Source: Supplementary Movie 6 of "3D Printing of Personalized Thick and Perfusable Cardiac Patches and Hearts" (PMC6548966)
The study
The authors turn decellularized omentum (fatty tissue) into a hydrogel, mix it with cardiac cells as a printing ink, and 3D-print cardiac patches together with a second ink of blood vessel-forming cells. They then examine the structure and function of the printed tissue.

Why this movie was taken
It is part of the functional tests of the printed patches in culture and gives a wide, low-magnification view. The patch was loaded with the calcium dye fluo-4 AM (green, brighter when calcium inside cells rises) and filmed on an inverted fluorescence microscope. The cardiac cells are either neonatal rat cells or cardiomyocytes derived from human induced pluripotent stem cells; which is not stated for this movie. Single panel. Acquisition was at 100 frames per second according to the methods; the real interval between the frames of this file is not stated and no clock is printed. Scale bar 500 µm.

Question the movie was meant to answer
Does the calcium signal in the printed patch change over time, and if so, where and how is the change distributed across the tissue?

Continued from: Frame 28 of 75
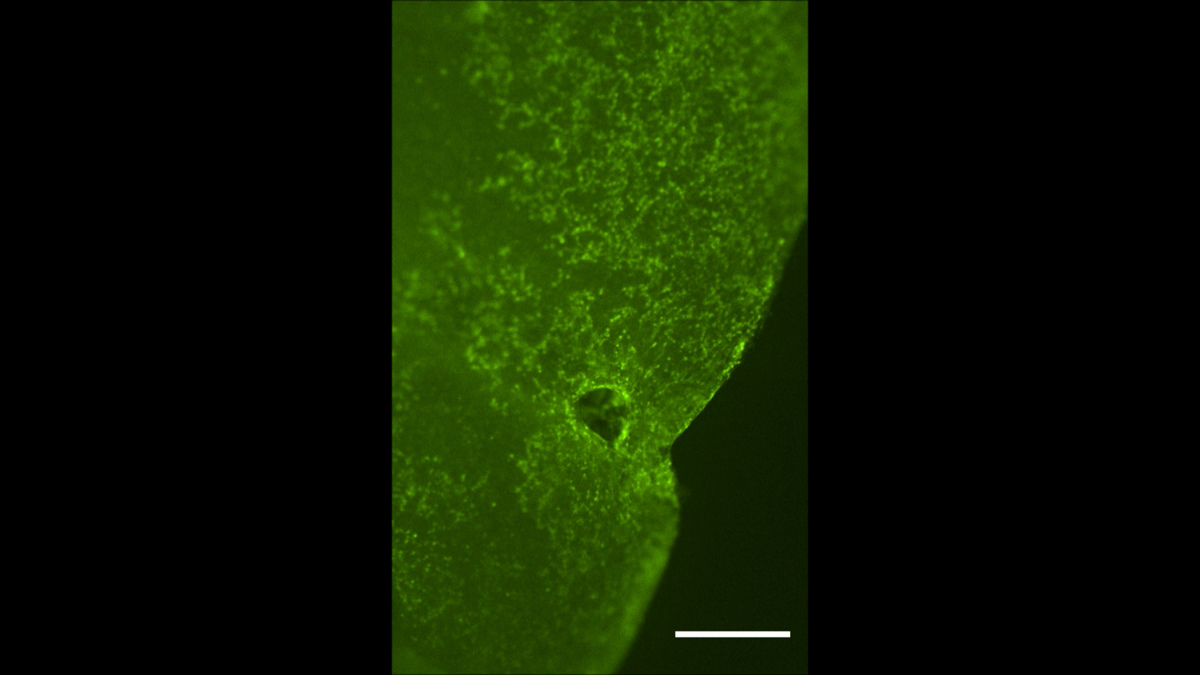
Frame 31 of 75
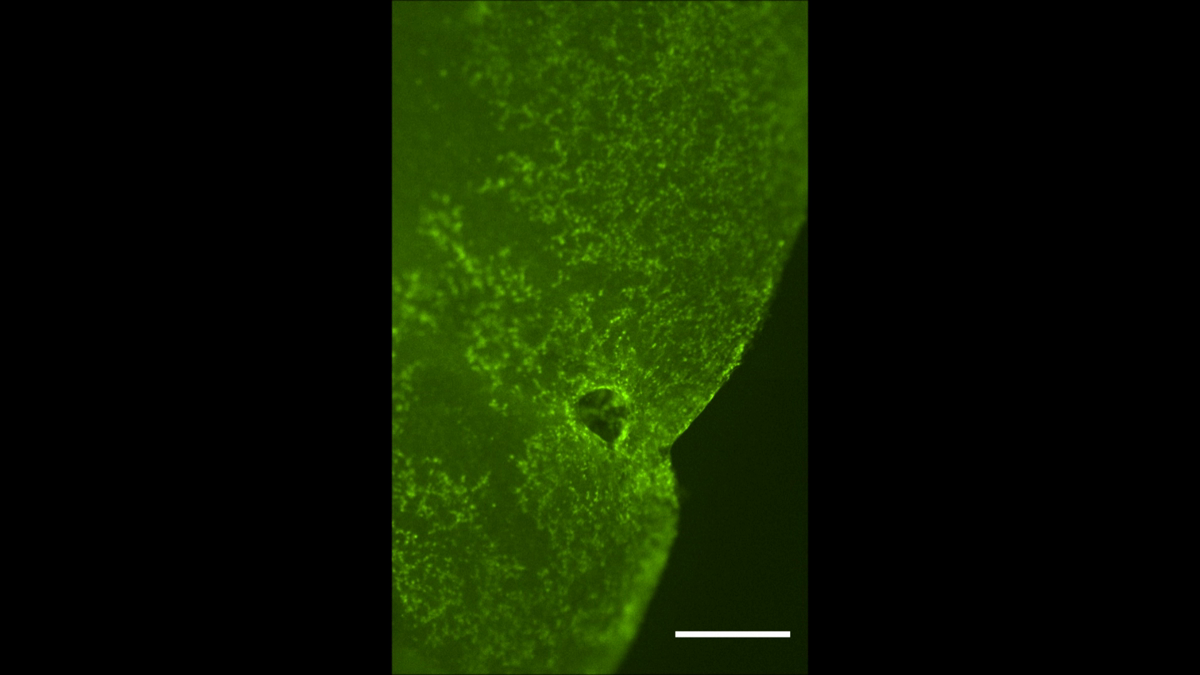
The second wave now reaches the far lower clusters, while the upper patch, activated first, is already clearing its calcium. Fluo-4 rises faintly in cells beyond the opening, then strongly in the lower clusters and the deep interior clusters, with the lowest cells still gaining in the last step. Most of this rise takes one or two frames, whereas the upper sheet dims gradually throughout, again the asymmetry expected of fast sarcoplasmic reticulum release and slower removal.

The lower clusters were last again, about 15 frames after their previous activation. Far tissue therefore follows each of these beats despite its delay, with no sign of dropped conduction. Cells facing the opening lead those deepest in the interior by about one to two frames, as in the first wave, so excitation probably reaches the lower clusters from that side.

Contraction now moves down the patch behind the calcium. The tissue between the opening and the free edge and the tissue beyond the opening each lose roughly 1% of their area or a little less, while the upper sheet stays near its shortest. The notch and opening hardly move outward or inward, so local shortening goes on without a clear shift of the edge.

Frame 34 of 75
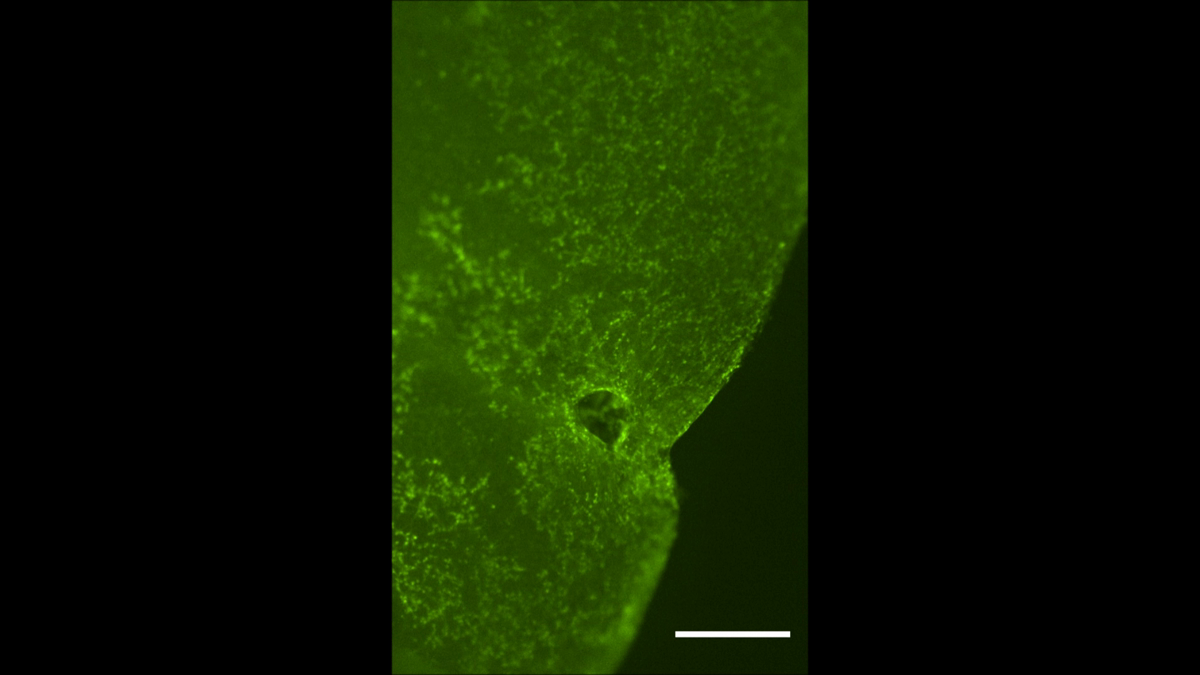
The patch has moved into recovery from the second wave, with calcium removal and then relaxation spreading behind the path of activation. Fluo-4 fades steadily through the upper sheet until its clusters are faint, then along the cell-rich free edge, around the opening's rim and, more modestly, in the tissue just beyond. The far lower clusters, recruited last, stay bright near their peak, and the deep interior clusters also fade less than the upper sheet. The tissue showed this same pattern about 15 frames ago, so recovery as well as activation repeats from beat to beat. The late regions are probably out of phase rather than slower at pumping calcium, through SERCA and the sodium-calcium exchanger.

No new front is visible at the upper end yet. The upper sheet regains over 1% of its area, while the lower clusters and the tissue beyond the opening reach their shortest. The notch and opening accordingly slide about 7 µm along the patch, away from the upper end, though they move inward by only a few micrometres. The sheet is thus pulled first toward the early-activated end and then back, which supports beat-linked contraction.

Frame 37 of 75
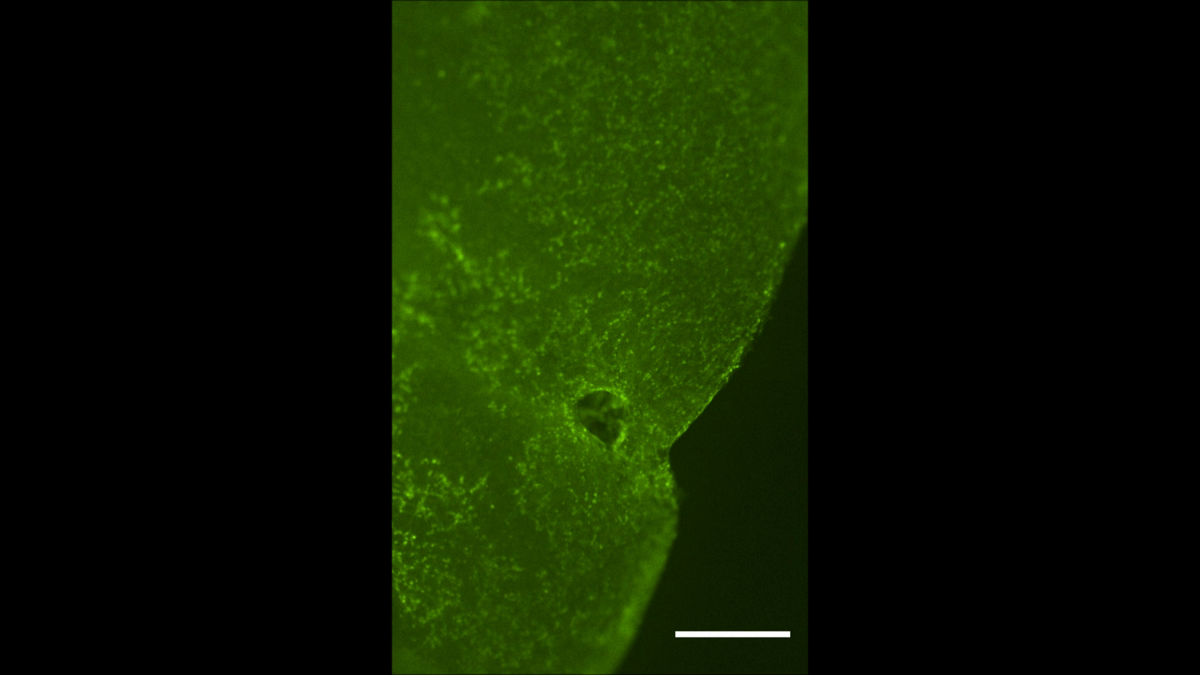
The whole patch is now clearing calcium from the second wave, and the late-activated lower clusters have joined in. Fluo-4 falls gradually in every step. The upper sheet, which began earliest, becomes faintest. The free edge, the opening's rim and the tissue beyond it continue to fade, and the lower clusters dim from their peak while staying the brightest cells in view. The deep interior clusters also decline. This steady, staggered fall fits each region pumping calcium back on its own schedule, probably through SERCA and the sodium-calcium exchanger.

No new front is clear at the upper end, although the earlier spacing of about 15 frames would put one there around now. The next beat may be slightly late, or its first rise may still be outside the view or too weak to resolve; this is too little to call the rhythm irregular.

The upper sheet keeps lengthening, by about 0.6% in area, and the tissue beyond the opening has begun to lengthen, so relaxation is also staggered. The notch and opening move inward together by about 4 µm. This inward shift is smaller than during the previous decline, but the lengthening of the tissue is the same.

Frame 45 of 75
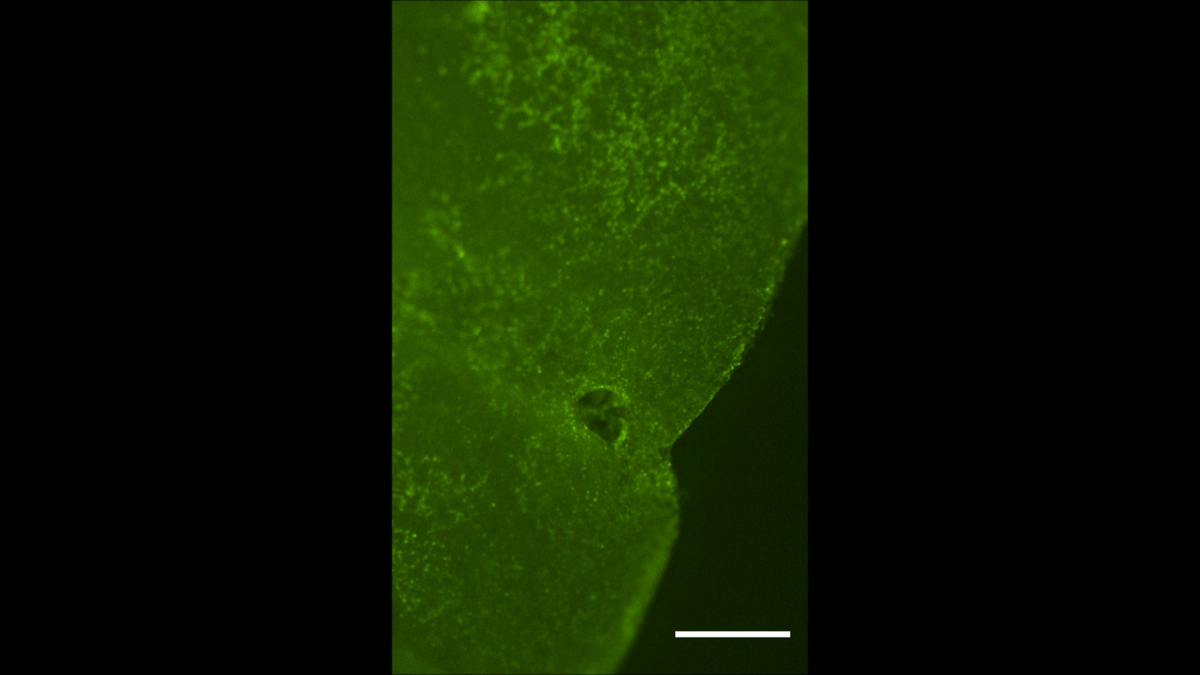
A third beat has now entered the patch, and it is late. The tissue first keeps clearing calcium from the second wave. Fluo-4 then rises faintly at the upper limit of the view, brightens in the upper interior, and in the last step sweeps to about 1 mm into the field, advancing roughly 350 µm in that step. The entry point and interior-first order match both earlier beats, so the pathway is unchanged.

The front passes its 600 µm mark about 21 frames after the previous one, against 15-16 before. The earlier notes' regular rhythm therefore no longer holds. Every third step of the file covers about half the change of the others, so the frames are unevenly timed, but in a repeating cycle too short to explain a six-frame delay. This favours spontaneous, variable pacemaking over fixed-rate pacing, and cultured heart cell layers do show variable spontaneous beat intervals (PMC9541716); a single dropped beat should have nearly doubled the interval.

During the longer pause almost the whole sheet returns to its relaxed dimensions, and the lower clusters fall further than before the second wave, which suggests more complete calcium removal. The opening's rim and free edge near the notch are not yet recruited, yet the notch and opening move about 5 µm outward and several micrometres toward the entering wave, probably pulled by tissue already active there.

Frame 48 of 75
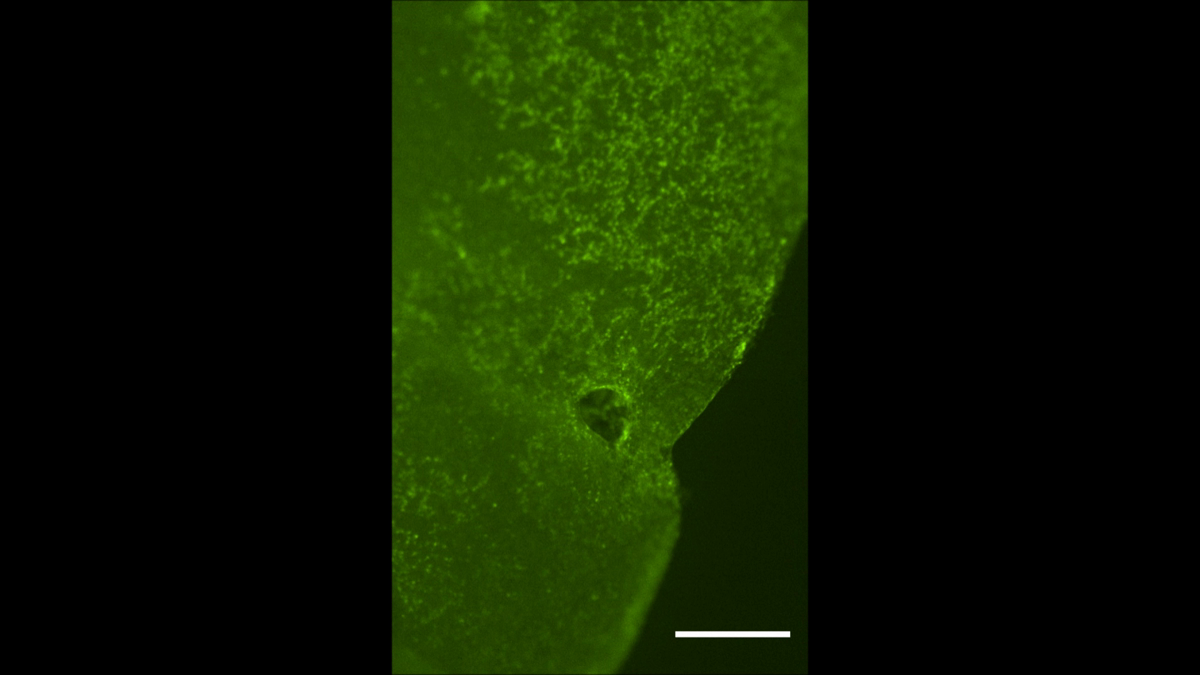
The third wave has crossed the upper patch and is just reaching the opening, by the same path as before. Fluo-4 rises first across the upper sheet toward the free edge, then down the cell-rich edge, and in the last step in the interior clusters and the cells above the opening and along its upper rim. Those interior clusters are late for the third time, which supports a fixed conduction delay. Travel from the 600 µm mark to the rim takes about 4-5 frames, as in the second beat. The longer interval was therefore set at or before the wave's entry, probably by a slower pacemaker, rather than by slower conduction here.

Tissue beyond the opening is not clearly recruited, and the far lower clusters keep fading.

The recruited upper sheet contracts by nearly 2% of its area, while the tissue around and beyond the opening stays at its full length. The opening and notch shift outward together by roughly 6-7 µm as the front arrives, as in the second beat. After so long a pause the lower tissue had already relaxed, so pull from the contracting upper sheet is the likelier cause.

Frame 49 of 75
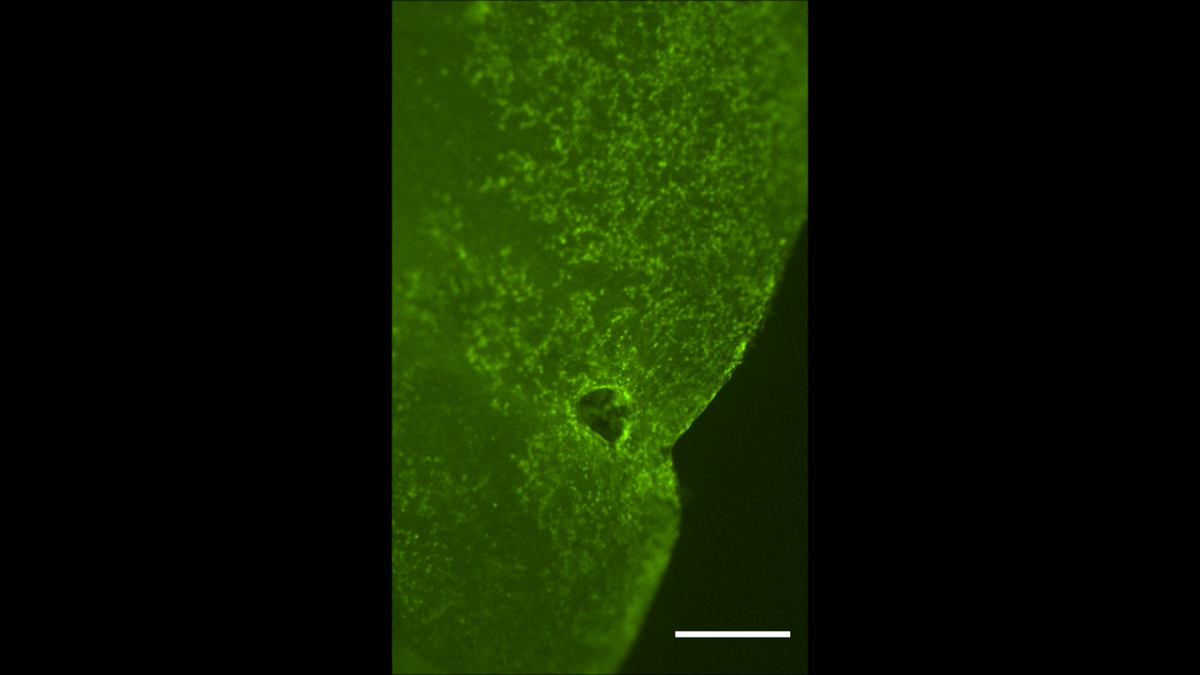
The third wave passes the opening in a single step, recruiting cells all around its rim and well into the tissue beyond, so conduction here survives the longer pause. Fluo-4 rises together along the inner side of the rim, in the bridge to the notch, and in branching clusters up to roughly 500 µm past the opening, fading with distance. The interior clusters beside the opening brighten in the same step. Near-simultaneous activation on both sides again leaves the route unresolved.

The second wave reached this stage about 21 frames ago, the same lag seen nearer the entry point, so the delay is carried along unchanged. This supports a late-firing source rather than slowed conduction. The local jump within one frame fits rapid sarcoplasmic reticulum release in newly excited cells.

The far lower clusters are not yet recruited, again making them late members of the beat. The notch and opening stay still, so calcium has risen here without resolvable local shortening.

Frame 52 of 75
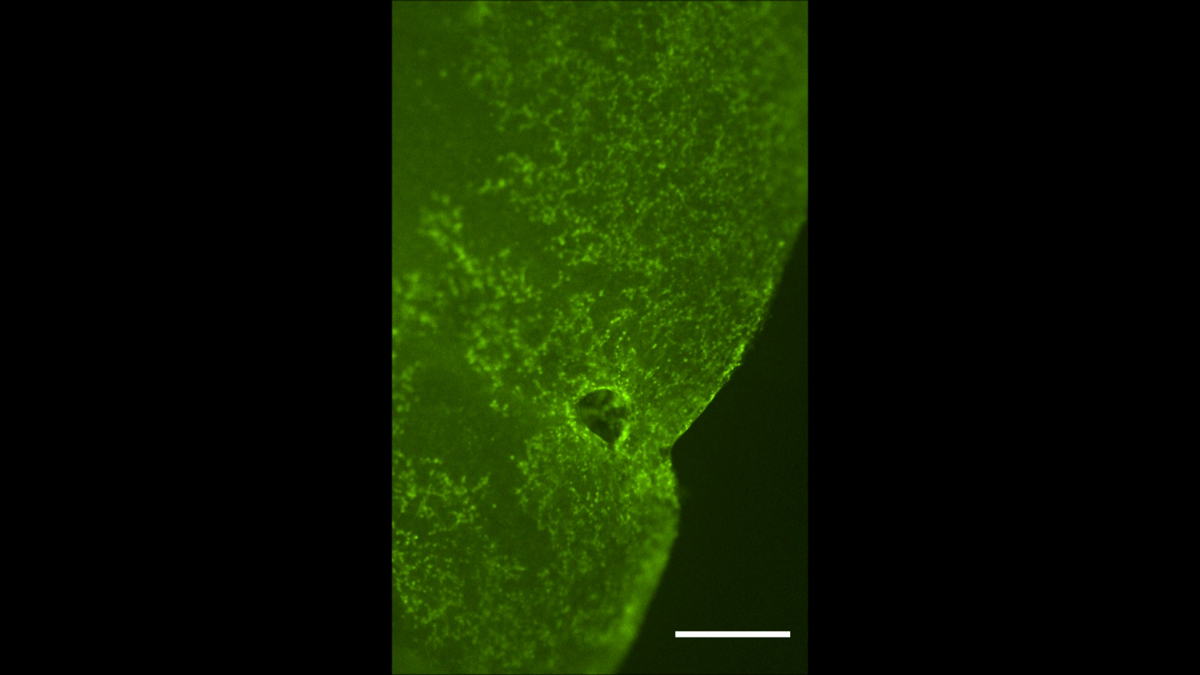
The third wave reaches the far lower clusters, completing its crossing, while the upper patch has begun clearing calcium. Fluo-4 first rises faintly in cells beyond the opening and in the parts of the lower clusters facing it. It then climbs sharply across the lower clusters in the next step and gains a little more in the last. The deep interior clusters fill in too, with their tip farthest from the opening among the last to brighten. This order, now seen three times, makes it likely that excitation reaches the lower clusters from the opening's side, probably over sparse cell bridges, although sources below the focal plane or outside the field remain possible.

The lower clusters again follow the rim by about two frames, and their own last activation by about 21, so the longer pause has not visibly changed conduction here.

The middle sheet and the tissue beyond the opening now contract, losing about 0.7% and 1% of their area, and the lower clusters start to shorten, while the upper sheet passes its shortest point. The notch and opening shift inward by about 5 µm as tension builds in the lower patch.

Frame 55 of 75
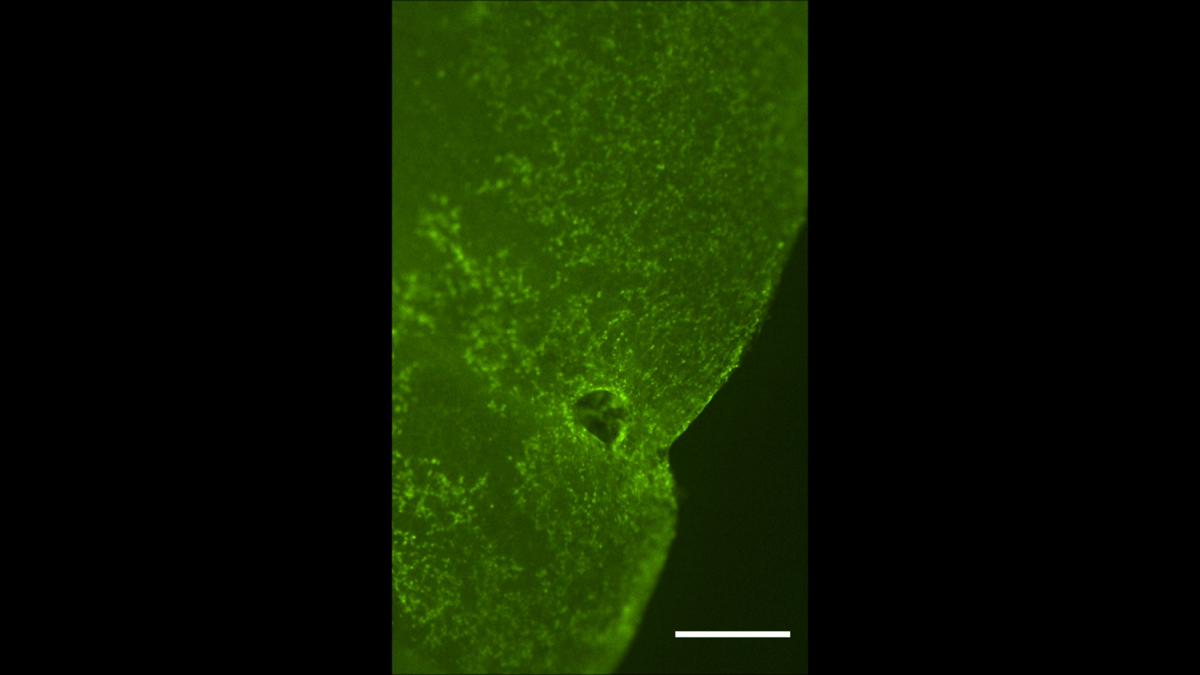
Calcium removal from the third wave is spreading behind its activation path, and relaxation follows it. Fluo-4 falls step by step through the upper sheet, then along the cell-rich free edge, and only modestly at the opening's rim. The far lower clusters, recruited last, stay near their peak, and the deep interior clusters also hold more calcium than the upper sheet. Recovery order therefore matches the earlier beats despite the longer pause, probably because each cell starts pumping calcium back after its own release.

The upper sheet lengthens again, regaining about 1% of its area, while the tissue beyond the opening and the lower clusters are at their shortest, one to three frames after their calcium peaked. The notch, opening and interior cells move inward together by about 10 µm, and the free edge farther up moves too, about 6 µm inward and 6 µm away from the upper end. Most of the visible sheet is thus displaced, but unequally, as the early-activated part lets go while the late-activated part still pulls. The change in spacing between cells, unlike the displacement alone, cannot be explained by drift.

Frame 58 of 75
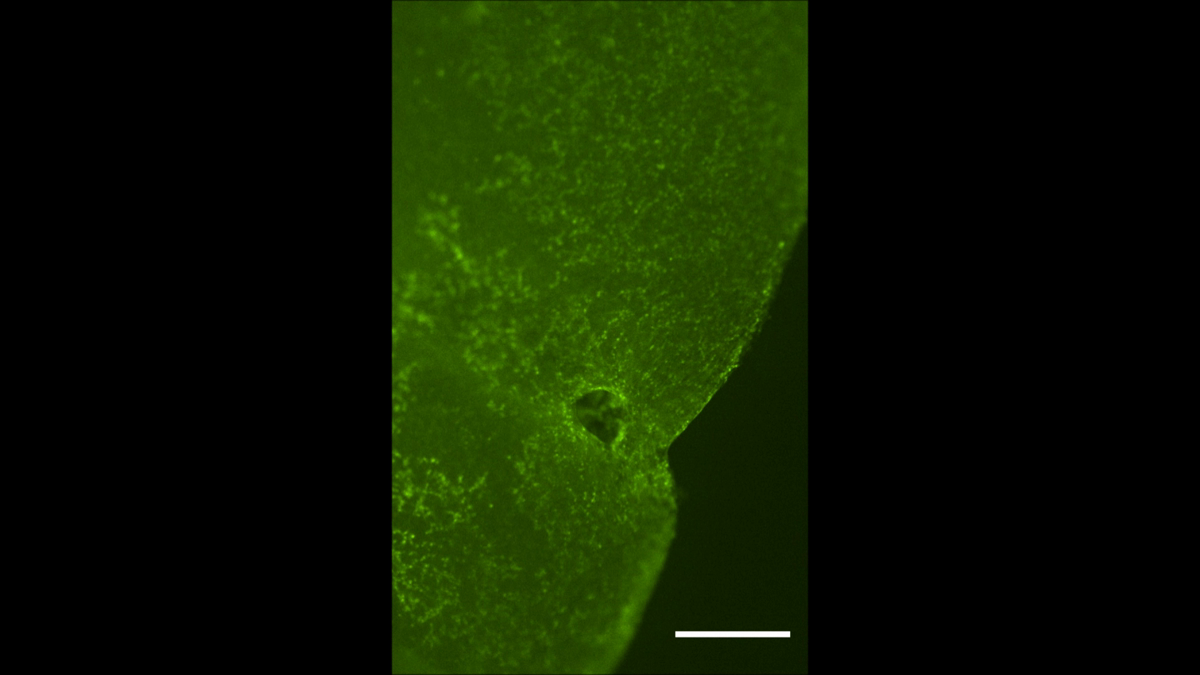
The whole patch is now clearing calcium from the third wave, including the late-activated lower clusters, which have left their peak. Fluo-4 falls gradually in every step. The upper sheet becomes faintest, the free edge and the tissue beyond the opening fade, and the deep interior and lower clusters dim while staying comparatively bright. Within the lower clusters, the sparser cells nearer the opening lose signal more clearly than the dense group deeper inside. That fits their earlier recruitment, although differences in cell density could add to it. The slow, staggered decline again looks like each region removing calcium on its own schedule, probably through SERCA and the sodium-calcium exchanger.

No new front is visible at the upper end. A beat at the shorter interval of about 15 frames should be entering about now, so the source may again be firing late, but it is too early to tell.

Relaxation is well under way: the upper sheet regains nearly another 1% of its area and the tissue beyond the opening about half a percent. The lower clusters, last to contract, have only just begun to lengthen. The notch and opening move only about 3 µm further inward, so the edge shows little of this.

